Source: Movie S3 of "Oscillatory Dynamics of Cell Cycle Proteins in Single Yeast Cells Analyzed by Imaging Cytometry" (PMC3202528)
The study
The authors use time-lapse fluorescence microscopy on unsynchronised budding yeast (Saccharomyces cerevisiae), in 16 strains each carrying GFP fused to the C-terminus of one cell cycle regulator, and measure the abundance and localization of each protein in individual cells.

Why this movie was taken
It shows the Net1-GFP strain. Net1 is a core subunit of the RENT complex, listed from earlier work as a nucleolar protein. Green is Net1-GFP; grey is phase contrast, which shows cell outlines and buds. Cells grow under a thin agar slab in synthetic complete medium with 2% glucose at 30°C, 60× objective. Standard imaging was one autofocused plane every 5 min for up to 5 h; that this movie comes from that series, rather than the z-stack series, is likely but not stated. Single panel; no clock or scale bar is visible in the frames seen.

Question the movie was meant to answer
How do the brightness and position of Net1-GFP in individual cells behave over time as the cells grow and bud?

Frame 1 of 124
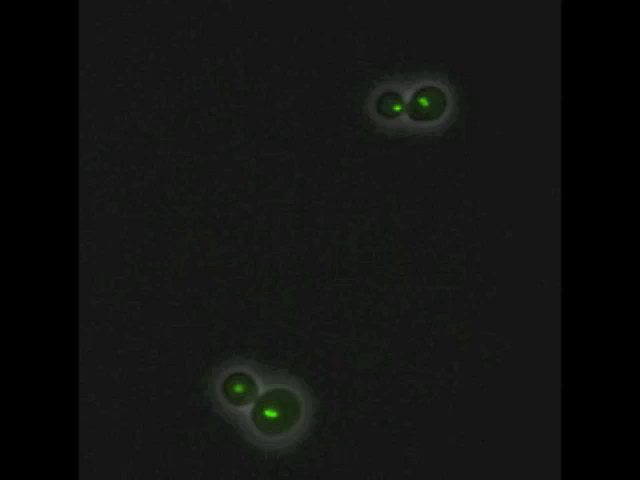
Net1 organises the nucleolus of these budding yeast cells, the crescent of rDNA repeats and ribosome-making machinery at one side of the nucleus. From other work, Net1 sits on rDNA, partly through Fob1, recruits the silencing protein Sir2, promotes RNA polymerase I transcription and holds the phosphatase Cdc14 inactive. In anaphase, phosphorylation of Net1 frees Cdc14, which helps shut down mitotic CDK and drive mitotic exit, while Net1 itself is thought to stay largely on rDNA. The GFP fusion therefore reports where Net1 is and how much is there, but not Cdc14 release. The movie asks whether Net1's amount or location changes with the cycle, and how it is shared between mother and daughter.

Two pairs are present, each a larger cell joined or pressed to a smaller one, probably mother and daughter. Every cell body already holds its own compact Net1 focus, so the nucleoli have segregated in both pairs; the cells are probably in late mitosis or early G1, though phase contrast cannot show whether cytokinesis is complete. The larger cells carry short bars, consistent with rDNA spread along the nuclear edge. The lower small cell's focus is softer and dimmer, perhaps because its nucleolus lies off the focal plane. The faint signal filling the cells could be autofluorescence or dispersed Net1.

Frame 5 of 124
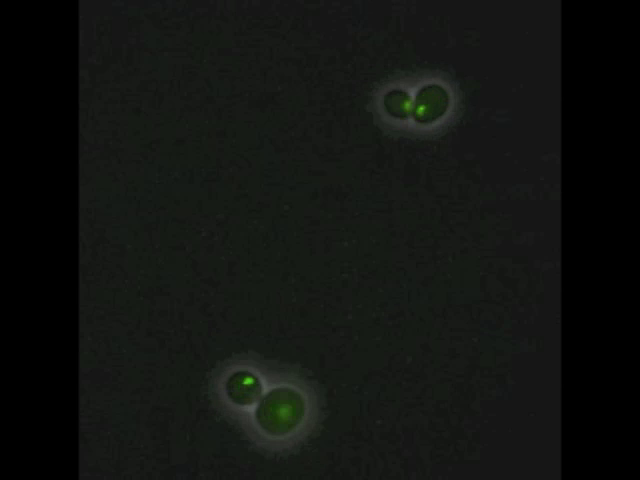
The cells keep Net1 gathered into one nucleolus each, while those nucleoli shift within the cell bodies; no new bud has appeared. In the lower pair the two cells trade appearances: the smaller cell's soft focus becomes sharp, bright and off-centre, while the larger cell's bar fades to a broad central haze. Because the changes are opposite and the pair has shifted slightly, the nucleoli have probably moved relative to the focal plane, which supports that explanation for the smaller cell's earlier dimness. A real loss or dispersal of Net1 in the larger cell is not excluded; a later return to a compact bar would argue against it.

In the upper pair, the larger cell's nucleolus now lies near the junction, facing its neighbour's, which was already close. Nuclear rotation or migration, driven by cytoplasmic microtubules pulling on the spindle pole body, could do this, as could rolling of the whole cell. Nothing here yet ties Net1 level to a cell cycle step.

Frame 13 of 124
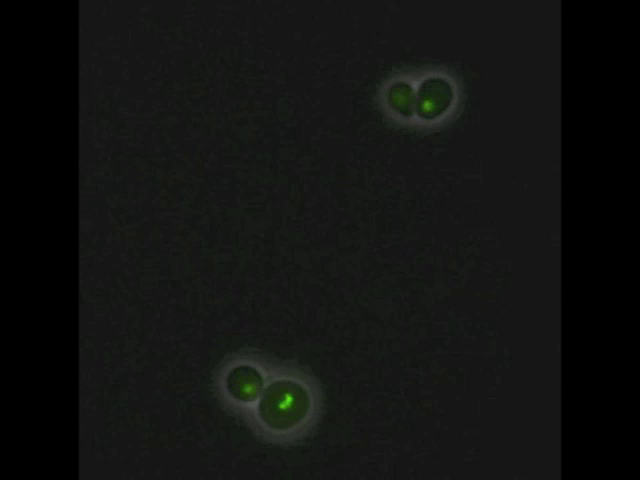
The larger cell of the lower pair has kept its Net1 on the nucleolus: its central haze first tightens to a spot, then reappears as a sharp, bent bar, the shape expected of an rDNA crescent seen side-on. This passes the test set earlier. The nucleolus roughly doubles in peak brightness over this interval, yet the signal summed over the whole cell rises by only about 15%, so Net1 was not lost and then made again. The nucleolus most likely turned or moved back into focus. Brief release within the cell and rebinding would also leave the total unchanged, so it remains possible. Each image is held for four frames, so this took two time steps, whose length is not shown.

The smaller partner's focus dims, then partly recovers on the side facing the junction, while the upper small cell's focus fades to a diffuse, more central patch. Its larger neighbour keeps a compact focus. Nuclei are probably still repositioning within the cells. With no new bud, these swings in brightness cannot yet be assigned to cell cycle control of Net1.

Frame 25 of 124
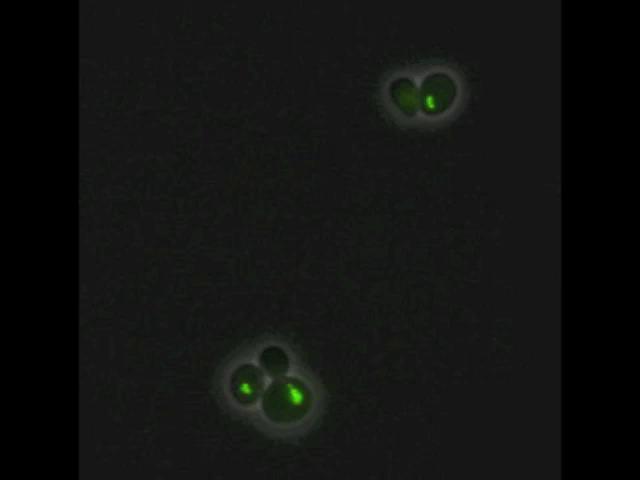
The larger cell of the lower pair has probably passed Start and committed to a new cycle. A bud appears beside the old junction and grows to more than half the mother's diameter. It seems joined to the larger cell, and axial budding beside the last division site would fit a haploid, though the neck is not resolved. The bud has no Net1 focus, as expected while cytoplasm and membrane enter before the nucleus. The mother's Net1 changes from a bent bar to a lobed mass that lies to one side and is no nearer the bud, but it sends a thin extension toward the neck. Microtubule-driven nuclear movement, or rDNA replication and reshaping, could explain this.

The smaller partner's focus blurs, then sharpens, while the upper small cell's sharpens, then blurs again; this still favours movement through focus over steady Net1 loss.

A bud this large within three images suggests that the images are more than 5 min apart.

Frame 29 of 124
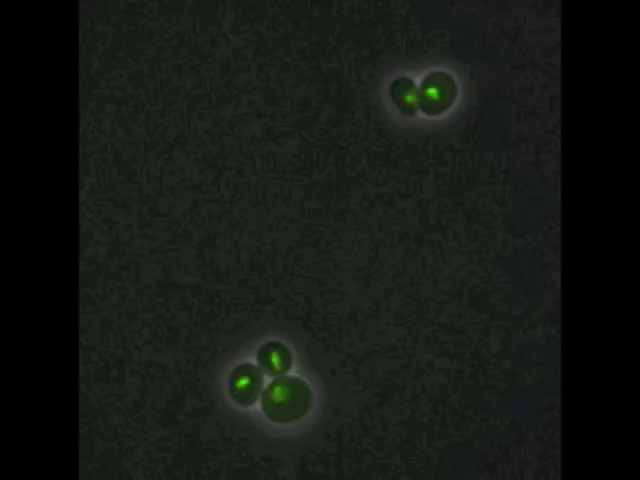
The larger cell of the lower group has passed through anaphase, sending part of its nucleolus into the bud. The bud, empty one image earlier, now holds a bright elongated Net1 bar pointing back toward the neck, while the mother's lobed mass has become a soft, dimmer patch nearer the bud. Compared with the three undividing cells, the mother's whole-cell signal falls by about 30%, the bud gains a matching amount, and their sum is unchanged within a few percent. Net1 therefore most likely arrived on rDNA drawn in by the spindle, not by fresh synthesis. The smaller partner stays bright, which strengthens the case that the bud belongs to the larger cell.

In other work, rDNA is among the regions hardest to separate, needing Cdc14 and condensin (PMC4723626); the bar's shape could reflect that trailing. No Net1 bridge is visible, so separation is probably complete, though mitotic exit and cytokinesis cannot be seen. The mother's peak dims more than her total, so her patch is also partly out of focus.

In the upper pair, still unbudded, the smaller cell's focus sharpens again beside the junction, further evidence against lasting Net1 loss.

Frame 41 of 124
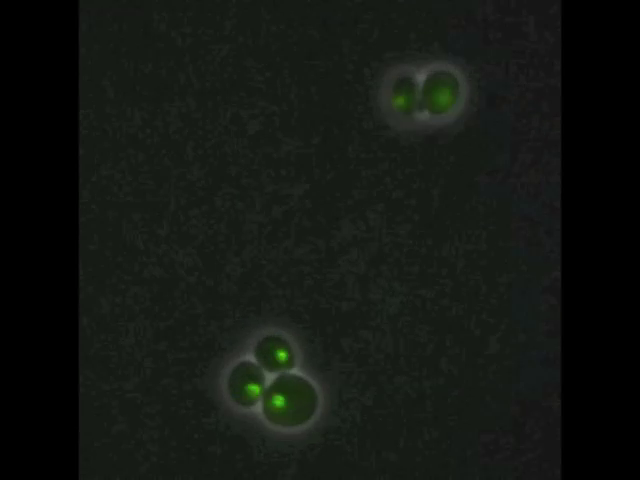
The mother in the lower group has kept a substantial share of Net1 through division. Her patch fades to a broad haze for two images, then returns in a single step as a compact, bright focus. Mitotic release and rebinding of Net1 is a possible reading, but the daughter's focus stays sharp throughout and the mother's whole-cell signal does not fall further while the patch is hazy, so her nucleolus more likely left the focal plane and came back.

The daughter's long bar shortens into a spot, moves toward the mother and then rounds up, as if the rDNA were recoiling after segregation while the nucleus repositions. The smaller partner's bar also rounds, briefly looking ring-like, perhaps a looped rDNA array seen face-on. With no new buds, all three are probably in G1.

In the upper pair, Net1 blurs in the larger cell, but its outline and halo change too, which points to focus. A faint grey body appears in the cleft between the two cells and may be a bud beginning.

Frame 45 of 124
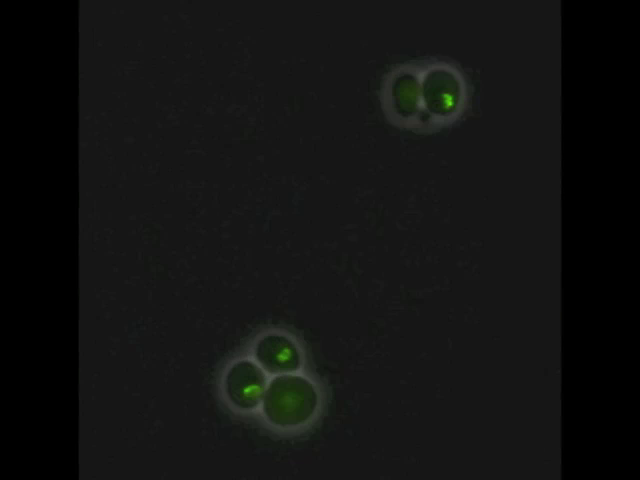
The larger cell of the upper pair still holds a full nucleolus: in a single time step its haze resolves into a sharp, lobed, C-shaped Net1 focus, probably a folded rDNA array. Its smaller neighbour goes the other way, from a spot to a faint haze. The faint body in their cleft is now darker, clearer and at the outer edge of the junction. It is probably a new bud, which would mean one of the pair has passed Start, but it needs to grow to confirm this, and its parent cell is unclear.

In the lower group the mother's compact focus becomes a broad central haze again, although she has no visible bud. Mitotic release of Net1 is therefore unlikely; her nucleolus has probably moved above or below the focal plane, which her greater depth allows. The two smaller cells keep their Net1, one as a narrow arc and the other as a lobed body, so nucleolar shape or orientation changes while Net1 stays bound.

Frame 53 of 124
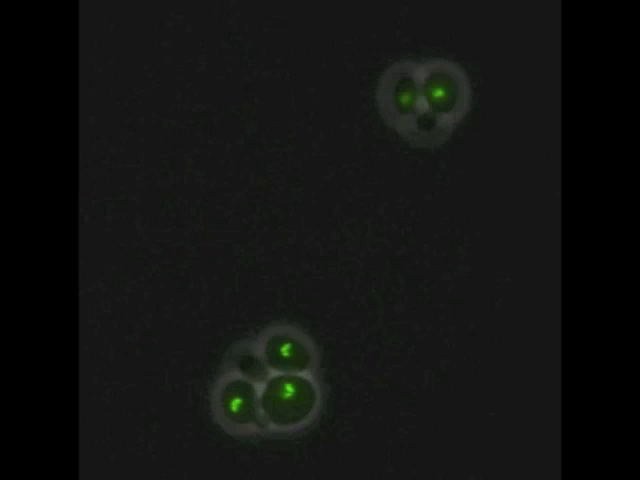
Both groups have now entered a new cycle, while Net1 stays in the nucleoli of the existing cells. The tiny body at the junction of the upper pair grows at each time step, confirming it as a bud. In the lower group a second bud emerges between the two smaller cells, which move apart as it enlarges. Neither bud contains a Net1 focus, as seen before nuclear entry in the earlier cycle. Neither bud neck is resolved, so the parents are uncertain. A faint small body on the other side, between one smaller cell and the largest cell, may be another bud.

The largest cell's haze tightens slightly, then becomes a bright, lobed focus facing the junction. Her recovery again supports nucleolar movement through focus over Net1 loss. Her two smaller neighbours now also show folded or notched foci; rDNA folding could explain these shapes, with replication-linked reshaping only a possibility. In the upper pair the smaller cell's focus returns near the bud, then softens as the outlines also change, so its dimming is probably optical.

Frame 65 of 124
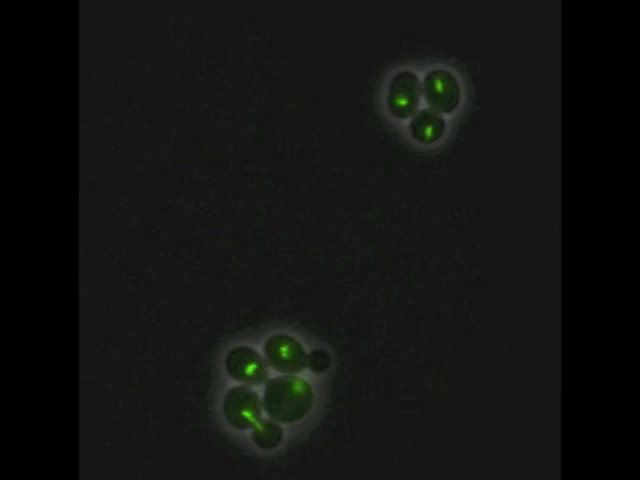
The cells are passing through anaphase one after another, and Net1 stays on the rDNA as it is pulled into each bud. In the upper group, the larger cell's bar becomes a lobed mass with a thin strand reaching the bud. One step later both bodies hold compact foci and the strand is gone; the mother's whole-cell signal has dropped by about a third and the bud holds about 40% of the pair's total. In the lower group, one smaller cell's haze sharpens into a bar that now stretches through the neck into its bud, probably rDNA caught before final separation.

These bridges are direct evidence that existing Net1 is transferred. They also fit the view that Net1 remains on rDNA while freeing Cdc14, although that release is invisible here.

The bud between the smaller cells gains a Net1 arc as the largest cell's lobed focus becomes a curved band. The largest cell is probably its parent, since both smaller cells now carry other buds and her whole-cell signal falls by nearly 40% in the same step. The remaining smaller cell has a lobed focus and an empty new bud, so it is earlier in its cycle.

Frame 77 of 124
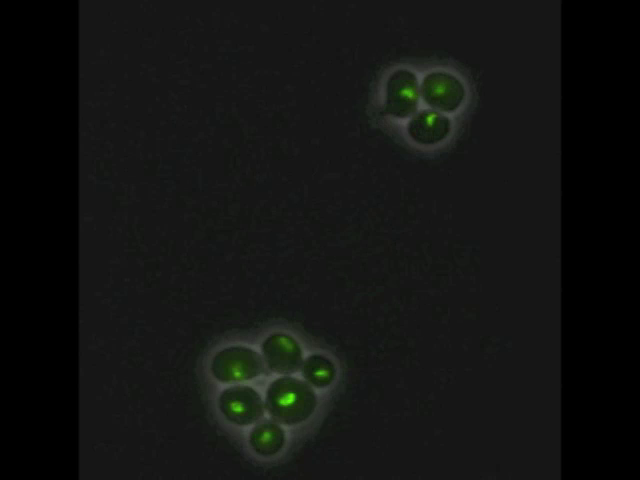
The last budded cell of the lower group has now passed through anaphase, as its earlier stage predicted. Its compact Net1 mass first moves toward the neck while the bud is empty, then faint patches lie on both sides of the neck, and one image later the bud holds a sharp bar and the mother a softer patch away from the neck. Spindle-driven segregation of Net1-bearing rDNA best explains this order. The brief dimness at division could be Net1 dispersing, but its neighbour divided with a bright bridge, so defocus is likelier.

That neighbour's bridge is gone within one image, leaving a separate focus in each cell, so its rDNA has apparently finished separating. The largest cell's haze becomes a striped mass and then a thick bar, probably looped rDNA coming into focus.

In the upper group, the young daughter enlarges and her nucleolus shifts to face the other cells, as nuclei reposition after mitosis. A faint bulge on one older cell may be a new bud.

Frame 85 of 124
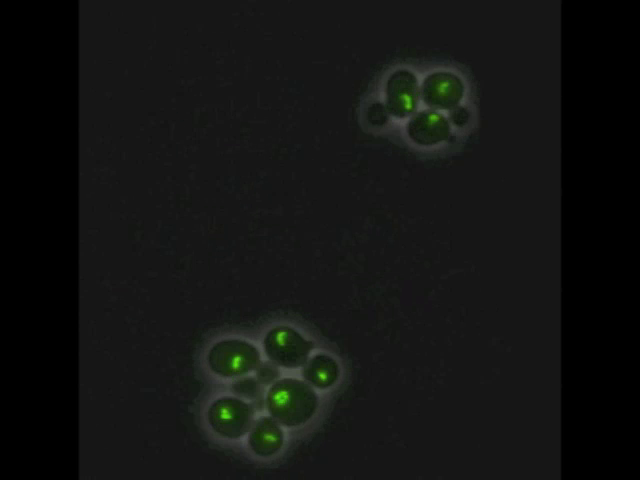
Cells in both groups are passing Start and building new buds, the established mothers again and some younger cells for the first time in this movie, while Net1 stays on the rDNA of the existing nucleoli. In the upper group the suspected bulge grows into a round bud on the original smaller cell, a second bud emerges between the other two cells, and a tiny point on the lower cell, born in the last wave, may be a third. In the lower group, dim new bodies, probably buds, push in among the cells, and the top cell gains a small protrusion. None carries a Net1 focus, as in the earlier cycle before anaphase. The two smallest daughters of the lower group show no clear bud, consistent with the longer G1 known for small daughters (PMC2756959).

The largest cell's Net1 bar opens into a rosette with dark gaps, probably looped rDNA seen face-on. The top cell's haze becomes a cup, then a C, and the bottom daughter's haze returns as a bar, again favouring reorientation and focus.

The upper mother's bud-to-bud interval spans only nine or ten distinct images, so these are probably nearer 10 min apart than 5.

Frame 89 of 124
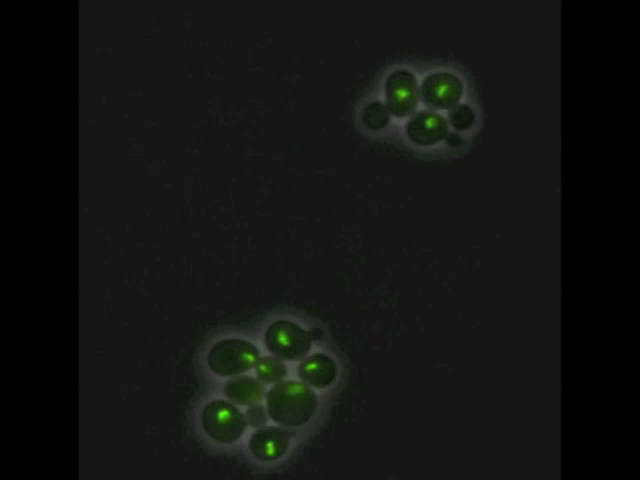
In the lower group, a young cell that received its own nucleolus in the last wave has entered her first anaphase and split her nucleolus with her bud. Her Net1 bar has moved to the neck, and the bud, empty one image earlier, now holds a second focus just across it; her whole-cell signal falls by about a third. Both foci trail close to the neck, not at the far ends, as expected if rDNA separates last; a thin strand between them could be unresolved.

The largest cell is probably dividing too. Her sharp rosette becomes a smaller, soft patch as the neighbouring dim bud gains a diffuse signal on the side facing her. Her whole-cell signal falls by nearly 40%, as at her earlier divisions and unlike her swings in focus, so this is more than defocus. Segregation with both nucleoli out of focus fits best.

The top cell's protrusion and the upper group's tiny point have both grown, confirming them as buds. These and the upper group's two larger buds still lack Net1 foci, so their parents are probably before anaphase. The bottom daughter shows a faint bulge, possibly her first bud.

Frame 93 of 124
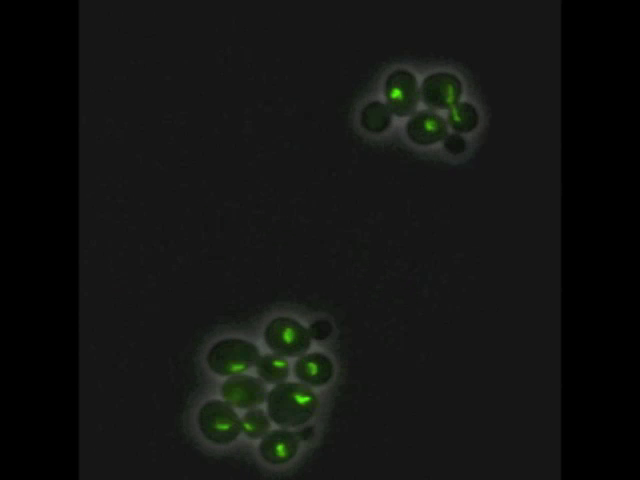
Two more cells have entered anaphase, each within one time step. In the upper group, one mother's compact Net1 focus is now a thin, dimmer strand running along the cell and through the neck into a bud that was empty one image earlier. This is another direct view of Net1 travelling with stretched rDNA; its dimness probably reflects the same protein spread over a greater length. In the lower group, the bottom-left cell's rounded focus has become a narrow bar, with a second focus just across the neck in its formerly empty bud.

The pair that divided one step earlier has moved on: its two foci have left the neck, so its rDNA has probably separated fully and the nuclei are repositioning.

The largest cell's patch is again a sharp bar, while the dim neighbour keeps a soft patch, now on its far side. Since the adjacent mothers have their own buds, she is probably its parent and has divided. The bottom daughter's bulge has grown into a bud, still empty.

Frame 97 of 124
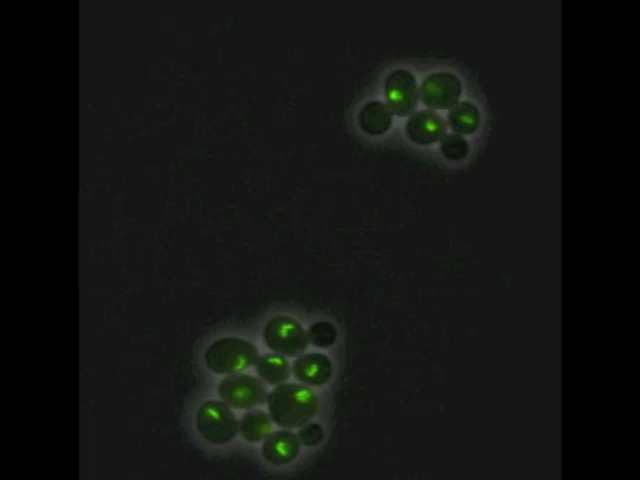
The two cells caught in anaphase one step earlier have now pulled their nucleoli fully apart, and Net1 has stayed gathered on both halves. In the upper group the strand through the neck is gone: the daughter holds a short bar clear of the neck, while the mother keeps only a haze away from it. In the lower group, the bottom-left mother's bar has swung to the side far from her bud, and the daughter's softer focus has crossed to its own far side. This opposite movement fits late spindle elongation pulling the last rDNA poleward, followed by recoil.

The upper mother's haze could be dispersed Net1, but the bottom-left mother, at a similar stage, stays sharp, so defocus is likelier. The dim neighbour's patch tightens, supporting its inheritance of a nucleolus.

The youngest buds enlarge without Net1. The upper group's other large bud is also empty, but its likely mother's focus lies toward it, so she is probably close to anaphase.

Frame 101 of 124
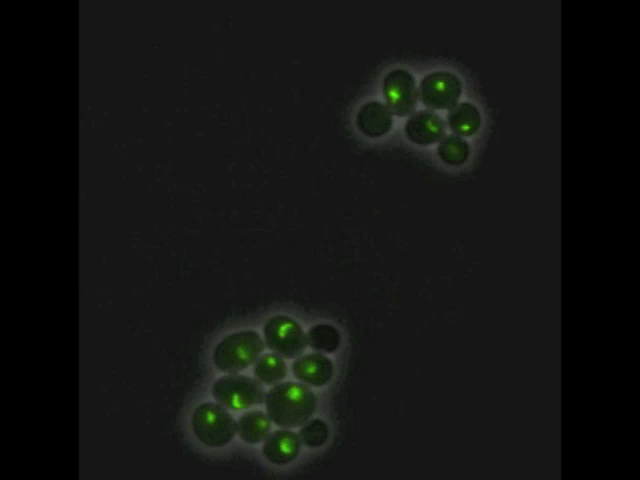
Another cell in the upper group has probably divided its nucleolus. The lower mother's compact Net1 focus becomes a dimmer, notched one, while her bud, empty one step earlier, gains a diffuse signal. Segregation with the bud's half out of focus fits best, but a sharp bud focus is still needed. She overtakes the mother I expected to divide next: that mother's focus still faces her larger bud, which remains empty, so bud size alone does not set anaphase timing.

The group's previous mother turns her haze into a sharp spot, confirming that she kept Net1 on her rDNA.

In the lower group, the bars of the bottom-left mother and the small central cell shorten into spots, and the bottom-left mother's daughter gathers a tighter focus. This may be rDNA recoiling after mitosis, though turning end-on looks similar. A neighbour's haze sharpens into a bent bar. The two youngest buds enlarge without Net1, consistent with pre-anaphase growth.

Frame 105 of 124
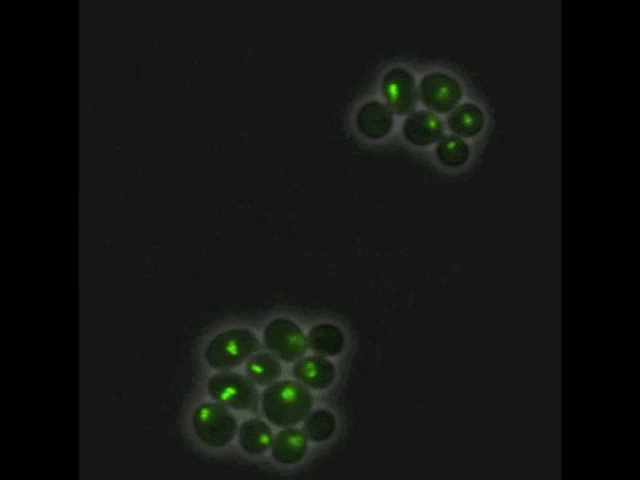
The lower mother of the upper group has divided her nucleolus. Her bud's diffuse signal is now a sharp Net1 spot on the side facing the rest of the group, and she keeps a small compact focus of her own near the bud. That meets the test set last time and favours defocus over dispersal. The cell with the larger, older bud has still not divided: her focus has become a bar and the bud stays empty.

In the lower group, two budded cells are probably preparing for anaphase. The top cell's sharp bent bar is replaced in one step by a soft patch beside the neck, while the bottom daughter's focus softens and shifts toward her growing bud. Both buds lack Net1, so nuclear positioning at the neck, probably by microtubules and motors, seems to precede entry.

The small central cell's spot is a bar again, which weakens my recoil reading and favours nucleolar rotation. The bottom-left mother's daughter now has a bright compact focus, confirming her inheritance.

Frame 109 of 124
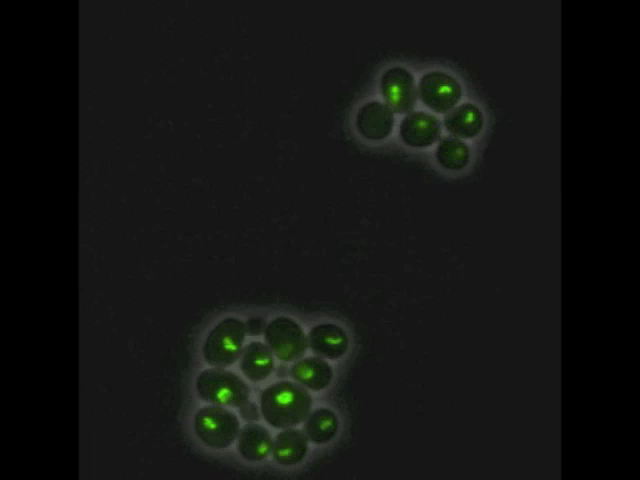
Both budded cells in the lower group that looked poised for anaphase have now segregated their nucleoli within one time step. The top cell's bud, empty before, holds a sharp Net1 bar, while her own patch has left the neck for the edge of the cell at right angles to the bud. The bottom daughter's bud also gains a bar, and her focus retreats to her far side. No strand joins either pair, so the rDNA has probably separated fully, with spindle elongation pulling the halves apart and the top mother's nucleus then perhaps turning. This is the bottom daughter's first division, and Net1 is shared in it too. In both pairs the mother's whole-cell signal drops by about 30% while the sum of mother and bud hardly changes; the top mother's extra faintness is therefore more likely defocus than loss.

Three small bodies without Net1 appear among cells that divided earlier, probably new buds marking another round of Start, though their parents are unclear.

In the upper group, the mother with the oldest bud still has not segregated: her focus is stretched and double-lobed, but the bud stays empty. Anaphase may be delayed or just beginning, or I may have misassigned the bud's parent.

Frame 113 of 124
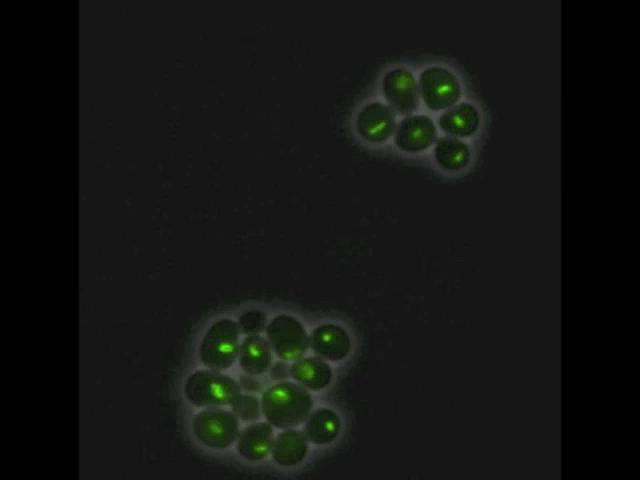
The delayed mother in the upper group has now segregated her nucleolus, within one time step. Her bud, empty throughout its growth, suddenly holds a sharp Net1 bar, while her bright double-lobed focus has become a soft patch at the end of the cell away from the neck. Mother and bud now share their combined signal about equally, and its sum is unchanged. This confirms the parentage I doubted and suggests her stretched focus was rDNA about to separate. No strand remains, so the spindle has probably pulled the halves fully apart. Her dimness combines a reduced share with probable defocus.

In the lower group, the top mother's haze becomes an arc hugging the same edge, away from the neck and to the side of it, so she did keep Net1, while her daughter's bar shortens to a spot. The bottom daughter's bud makes the same bar-to-spot change as her own focus blurs; post-mitotic recoil or turning end-on could explain the spots.

The three small bodies enlarge, confirming them as buds, and a fourth appears between the central cells. All lack Net1 foci, consistent with growth before anaphase.

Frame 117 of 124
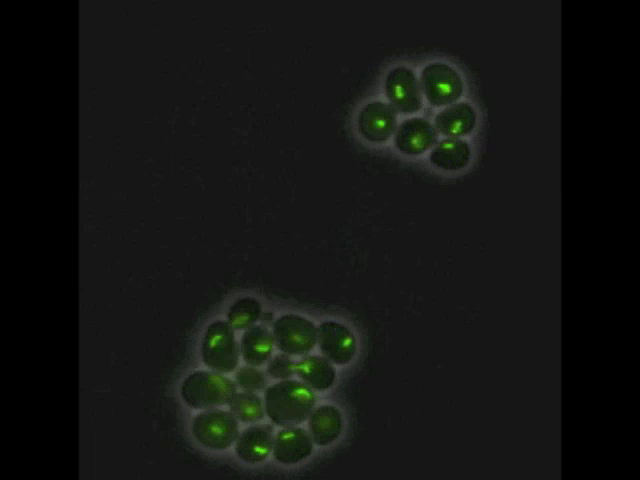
Three more cells in the lower group have probably entered anaphase within one time step. The clearest pulls a thin Net1 strand from her bright focus through the neck into a small bud that was empty, another direct view of Net1 travelling on stretched rDNA. The top bud gains a soft bar near the neck as the adjacent mother's thick bar becomes a smaller arc; no strand joins them, so that rDNA has probably separated. A third bud, between the left cell and the largest cell, gains a focus as the left cell's bright lobed mass becomes a haze. She is probably its parent, her faintness reflecting a reduced share and defocus. The remaining central bud enlarges without a focus.

In the upper group, the delayed mother's patch sharpens to a bar, showing she kept Net1 through division, while her daughter's bar shortens to a spot. The bottom daughter's haze likewise becomes a bar. Tiny bodies, one in each group, may be new buds.

